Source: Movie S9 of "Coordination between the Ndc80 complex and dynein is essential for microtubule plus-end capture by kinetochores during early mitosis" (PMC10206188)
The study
The authors examine how the Ndc80 complex and the motor dynein contribute to the attachment of microtubules to kinetochores in early mitosis, using human cells and purified proteins on glass.

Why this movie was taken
It belongs to a cell-free microtubule gliding assay viewed by total internal reflection fluorescence microscopy (TIRF), which shows only fluorescence close to the glass. Purified human dynein complex (100 nM solution) was immobilized on a coverslip, with no Ndc80. Taxol-stabilized microtubules containing rhodamine-labelled tubulin were then flowed in. This is the dynein-only condition, for comparison with surfaces carrying dynein plus Ndc80. Single panel, greyscale: the bright filaments are microtubules (560 nm excitation); dynein is not visible. Microtubule ends are not marked for polarity. The caption says playback is 15 times faster than real time; the frame interval is not given and no clock is visible. The caption gives a 5 µm scale bar, but none is evident in the frames seen. The file was matched by its number and caption, as the frames carry no label.

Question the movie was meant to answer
How do microtubules behave on a surface coated with dynein alone?

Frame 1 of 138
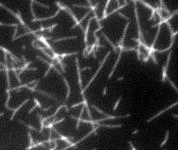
Dynein anchored to the glass is holding a dense layer of microtubules close to the surface, since TIRF shows only filaments that lie near the coverslip. Dynein is an ATP-driven motor that steps toward the microtubule minus end. When the motor is fixed, its stepping should instead push the filament along with its plus end leading. Human dynein without dynactin and an adaptor is known to be weakly processive and often autoinhibited, but many motors sharing one filament can still move it. Taxol suppresses growth and shrinkage, so displacement here should reflect motor force, flow or diffusion rather than tubulin turnover. With Ndc80, a non-motor microtubule binder, left out, the movie tests what dynein does alone: glide filaments, merely tether them, or let them go.

At this moment many microtubules cross one another and overlap in bright nodes, probably piled or bundled. Several are sharply bent, which could mean motors are pushing against a pinned segment, or that the filaments landed that way. A few fainter, blurred stretches probably rise off the glass. One region holds only a few short microtubules, perhaps because active dynein or landed filaments are sparse there. A single frame cannot show whether anything is gliding.

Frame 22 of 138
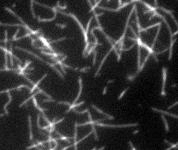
Surface-bound dynein is gliding the microtubules: many have slid along their own axes, with no common direction. Two neighbouring long filaments above the sparse region slide upward along their lengths. The central one moves the opposite way, and another below it advances sideways into the sparse area. Flow would carry everything one way and diffusion would jitter back and forth, so this steady, mixed motion points to motor stepping, with each filament's polarity probably setting its direction and its leading end being plus.

A long filament also leaves the right-hand bundle and pushes into the sparse region behind a rounded, blurred tip, probably a free leading end that curls or lifts off the glass before dynein ahead catches it. A short microtubule there glides toward it while another barely shifts, so working dynein is present in that region too, which weakens my suggestion that motors might be sparse.

The central filament bends as its front meets a crossing microtubule, probably because motors behind keep pushing while the tip is deflected or held. A bright, probably bundled cluster on the left stays in place while others slide past, perhaps pinned by inactive dynein or opposing motors.

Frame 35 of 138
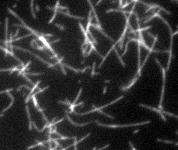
Dynein keeps the microtubules gliding, and some crossings now come apart as motors drive filaments through them. Near the top, an arched microtubule feeds into a knot, its tail following while its front emerges straight on the far side. On the right, a filament slides out of a bright bundle, which dims as the tail clears it. Such overlaps are therefore not all permanent crosslinks, although the left-hand bundle persists.

The central filament's tail advances into its node. Beyond that node, a kinked segment swings from pointing down to pointing up into the sparse area, then stays extended. This is probably a free leading end that lifted off the glass and was recaptured by other dyneins. Beside the dimming bundle, another filament bends into a hook while its tip barely advances, consistent with compression by motors behind a stalled front. Two tiny microtubules in the sparse region hardly move, perhaps held by inactive dynein or too few working motors.

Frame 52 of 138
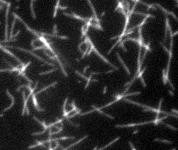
Dynein keeps driving microtubules in opposing directions, even beside one another. Below the upper knot, one filament's front advances down toward the sparse region while the neighbouring long diagonal withdraws upward. In the sparse region, a short bright microtubule travels up along the long blurred-tip filament as that filament advances down the other way, which flow cannot do. The tip itself fades and sharpens between images, as expected of a free end moving in and out of the thin TIRF layer.

On the right, a gap opens in what looked like one long upright filament. Its lower piece had been gliding down at a steady pace, and its tail now clears a second, short filament that slid out of the bundle and lags behind, so two overlapping microtubules have come apart and breakage is not needed. The long lower filament meanwhile slides along its length until its front crosses the upright one, bending only slightly.

The star-shaped cluster opens and rearranges, so some knots are temporary. The left-hand bundle still holds, and one tiny microtubule in the sparse region remains fixed, probably tethered by dynein that is not stepping productively.

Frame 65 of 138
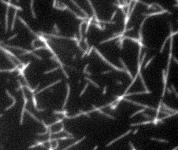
Dynein keeps gliding the microtubules, and crossings pull apart because each filament follows its own motors. At the node in the right half of the upper field, one filament slides outward toward the central knot, its tail clearing the right-hand overlap, while the long diagonal keeps withdrawing upward through the same node. The filament leaving the central knot draws its tail to the knot's edge, and the loop beneath opens. Its front curves where it meets a short neighbour, probably pushed along or deflected by contact. Low in the field, a straight microtubule shifts lengthwise at both ends, so it is being transported rather than growing.

The long filament with the bright tip shows the same thing more clearly: its tail leaves the right-hand bundle, which dims, while its tip moves on across the lower filament, and its length stays the same. The short bright microtubule has passed over it and separates on the far side. On the right, a long filament has advanced into the gap beside the upright piece.

The left-hand bundle and a tiny microtubule in the sparse region still hold their places, so dynein's surface grip is not productive everywhere.

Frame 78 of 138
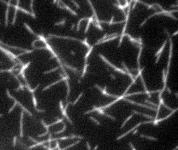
Dynein is transporting even very short microtubules through the sparse region. Two that lay tip to tip there part: one glides toward the lower right until it overlaps the tiny fixed microtubule, the other toward the lower left. Neither changes length noticeably, as expected for transport of Taxol-stabilized filaments. Their fixed neighbour stays put, so a microtubule can be held where others move freely, probably by inactive dynein or a damaged patch of motor attachment.

Stored bending is also being released. The zigzag filament crumpled in the central knot straightens and projects down into the sparse region, probably because motors pushed it until its front came free, although overlap with a short microtubule already lying there exaggerates its length. On the right, the arched filament withdraws upward from the node below it, and its sharp fold relaxes into a smooth curve. At lower left, the long filament's end leaves the tangle. The bright diagonal bundle at upper left still holds, so gliding and stalling continue side by side on dynein alone.

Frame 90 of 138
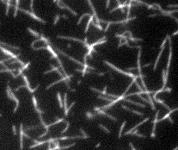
Dynein keeps dismantling the network one filament at a time. The long diagonal finally glides upward clear of its node, and the arch beneath it then parts: one portion draws back toward the central node, while the other curls into a small tangle of loops. The retreating portion was already gliding that way, so overlapping filaments sliding apart explain the gap; in kinesin gliding assays, Taxol-stabilized microtubules rarely break unless their leading tip is pinned (PMC9719553). The loops probably form where motors push against a stalled or pinned front, though several short overlapping filaments could look similar.

Alongside, the upright filament advances downward across the horizontal one and loses its kink, and the filament beside it pushes through the crossing, its tail following. At the far right, two short microtubules pass each other, one gliding down and the other up until it meets the top of the long upright filament, where the overlap looks like a sharp bend. At upper left, a diagonal filament moves downward while its upright neighbours withdraw upward, again excluding flow. The bright left-hand diagonal bundle keeps its place, but its upper end dims, so it has begun to loosen.

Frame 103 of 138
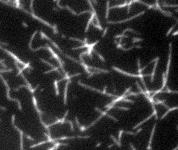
Dynein keeps sliding individual microtubules past anchored ones. In the lower centre, the long filament with a bright blob at its tip, which has been gliding out of the right-hand bundle since early in the movie, now advances clear of the crossings, while a short microtubule beside it moves the opposite way. Its length is unchanged, as transport predicts. The blob always rides at the leading, presumably plus, end, blurs and sharpens, and here swings sideways between images, so a curled or lifted free end is more likely than attached cargo, though an aggregate is possible. Nearby, a long filament glides past a tiny upright microtubule that stays put, so its tether does not block traffic.

The small tangle opens into a ring. At the central knot, arms shorten toward the node, as if filaments were being drawn through or into it. At far right, the two short microtubules separate from the long one in opposite directions.

The left-hand diagonal bundle is now coming apart: its bright upper end fades as filaments slide along it, and the upper end of the loop beside it springs free, so the loop opens into a wider arch. The bright cluster farther left still holds.

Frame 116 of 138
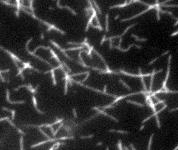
Dynein is now unpacking the tangles, as individual microtubules glide out of them. One emerges from the central knot and advances steadily until its front meets the long horizontal filament. The ring opens into an extended arm and several curved pieces, which favours overlapping filaments over the single buckled one I suggested, though breakage could contribute. At far right, a bent shape splits as one portion glides down and the other up and outward, while an arm from the left-centre node meets a short microtubule, making a new apparent fold.

The long chain at lower left parts early and quickly, probably by sliding or loss of a connecting filament, while the bright cluster above it stays anchored, so holding is local.

The blob-tipped filament keeps advancing, but its tip goes hazy, sharpens again farther on, then blurs once more, and now the front part of the filament is faint too. The return of a crisp tip shows that the earlier haze was reversible, so the end is probably lifting out of the TIRF layer where motor contacts are too few. The tiny upright microtubule remains tethered as its neighbour slides past.

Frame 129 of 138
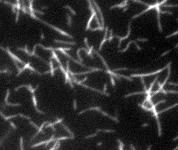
Dynein keeps redistributing the microtubules, breaking some connections and making others. The blob-tipped filament now lets go: after its front lifted, only its faint tail remains near the surface, then a diffuse haze, and then nothing, so the filament has probably swung off the glass, its last motors releasing it. As its tail leaves, the bright overlap on the long line between the left-centre node and the right-hand node vanishes, and the two filaments that had met there draw apart. That favours sliding apart over breakage. The apparent fold beside the left-centre node also resolves, as one arm advances past the short microtubule it had met.

On the right, the upper horizontal filament slides outward while the upright one descends, so their ends now meet in a corner that mimics a sharp bend. Below them, a short microtubule glides into the node and a small ring forms there, probably because motors keep pushing against a blocked front.

Where the hazy tip was, a crisp microtubule is visible, but a curved filament already ended there, so it need not be a recaptured end. The left-hand cluster holds and the tiny upright microtubule barely creeps, so gliding and tethering persist together.

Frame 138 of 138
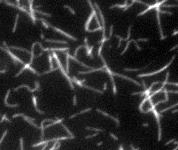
Dynein alone is still gliding microtubules at the end of the movie, and more junctions come apart. The node left of the centre opens as its parts leave in different directions: a short upright filament moves up, the bright diagonal slides down, and the horizontal arm withdraws sideways, so the bright overlap disperses. The shallow arch in the lower middle splits at its apex, one half gliding toward the lower left and the other slightly the opposite way. As I suggested, the right-hand corner was also two filaments meeting: the upper one slides outward while the upright one descends.

The ring below that corner widens, probably because motors feed more filament into a curve whose front is blocked. The left-hand cluster and tiny upright microtubule stay held. A dynein-coated surface therefore supports robust, multidirectional gliding, with local tethering and buckling. This movie cannot show how Ndc80 changes that balance.

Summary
Human dynein fixed to the glass walks toward microtubule minus ends, so it should push each Taxol-stabilized filament along with its plus end leading, as polarity-marked filaments showed in other work (PMC4158905). The 138 frames hold only 33 distinct images, each repeated about four times; the interval is not stated, so times are frame numbers. At frame 1 microtubules formed a dense, crossing network beside a sparse region. By frame 22 many were gliding along their own axes in mixed directions, and a blurred-tip filament was entering the sparse region. From frames 35 to 65, filaments slid through crossings and out of overlaps, and neighbours passed each other in opposite directions. By frame 78 even short microtubules were transported. From frames 90 to 116, tangles opened and the left diagonal bundle came apart. By frame 129 the blob-tipped filament had left the surface. By frame 138 more junctions had parted and a ring had widened on the right. A left-hand cluster and one tiny upright microtubule stayed nearly still. Gliding continued at a similar pace to the end.

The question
On dynein alone, most microtubules glide lengthwise, often far enough to rebuild the network, while a minority stay tethered, buckle or loop. The movie answers this clearly in qualitative terms. Frames 22 and 52 show opposing motion that flow cannot explain; frame 78 shows short filaments being moved; frames 116 to 138 show junctions separating and motion persisting. One long filament kept its length while travelling from frame 5 to 112, which is transport, not growth. Speed is provisional: if the scale bar in the companion Movie S11 applies here, two traced filaments moved about 0.65 to 0.7 µm per distinct image, and if playback is 30 frames per second this is about 0.3 µm/s, within the range reported for human dynein gliding (PMC4158905). Direction relative to polarity is not shown, because ends are unmarked. This movie alone says nothing about Ndc80; in the companion movie with dynein plus wild-type Ndc80 the filaments rearrange far less, but that is one field against one.

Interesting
First, held microtubules persist beside moving ones: the tiny upright filament creeps less than about 1 µm in the whole movie, and a short hooked one at left barely changes from frame 52 to 138, while others travel more than 15 µm. Inactive dynein could tether them, or tubulin could stick to bare glass. The holding is clear, its cause is not. Test with labelled dynein, dynein-free glass, ATP removal and fresh ATP.

Second, filaments curl into loops and rings, notably on the right at frame 138. Motors probably push behind a blocked front, which would give a visible sign of force against a load. I am moderately sure, since overlapping short pieces can mimic loops, as several apparent folds and breaks here proved to be. Test with sparse, polarity-marked microtubules and varied dynein density.

Third, one long filament, about 10 µm on that scale, glided with a rounded tip that blurred and sharpened repeatedly, then faded from the front and was gone by frame 129. A free leading end that escapes the TIRF layer and is usually recaptured, until the last motors let go, fits well; I am fairly confident of the lifting, less so of full detachment. Test with simultaneous TIRF and epifluorescence.

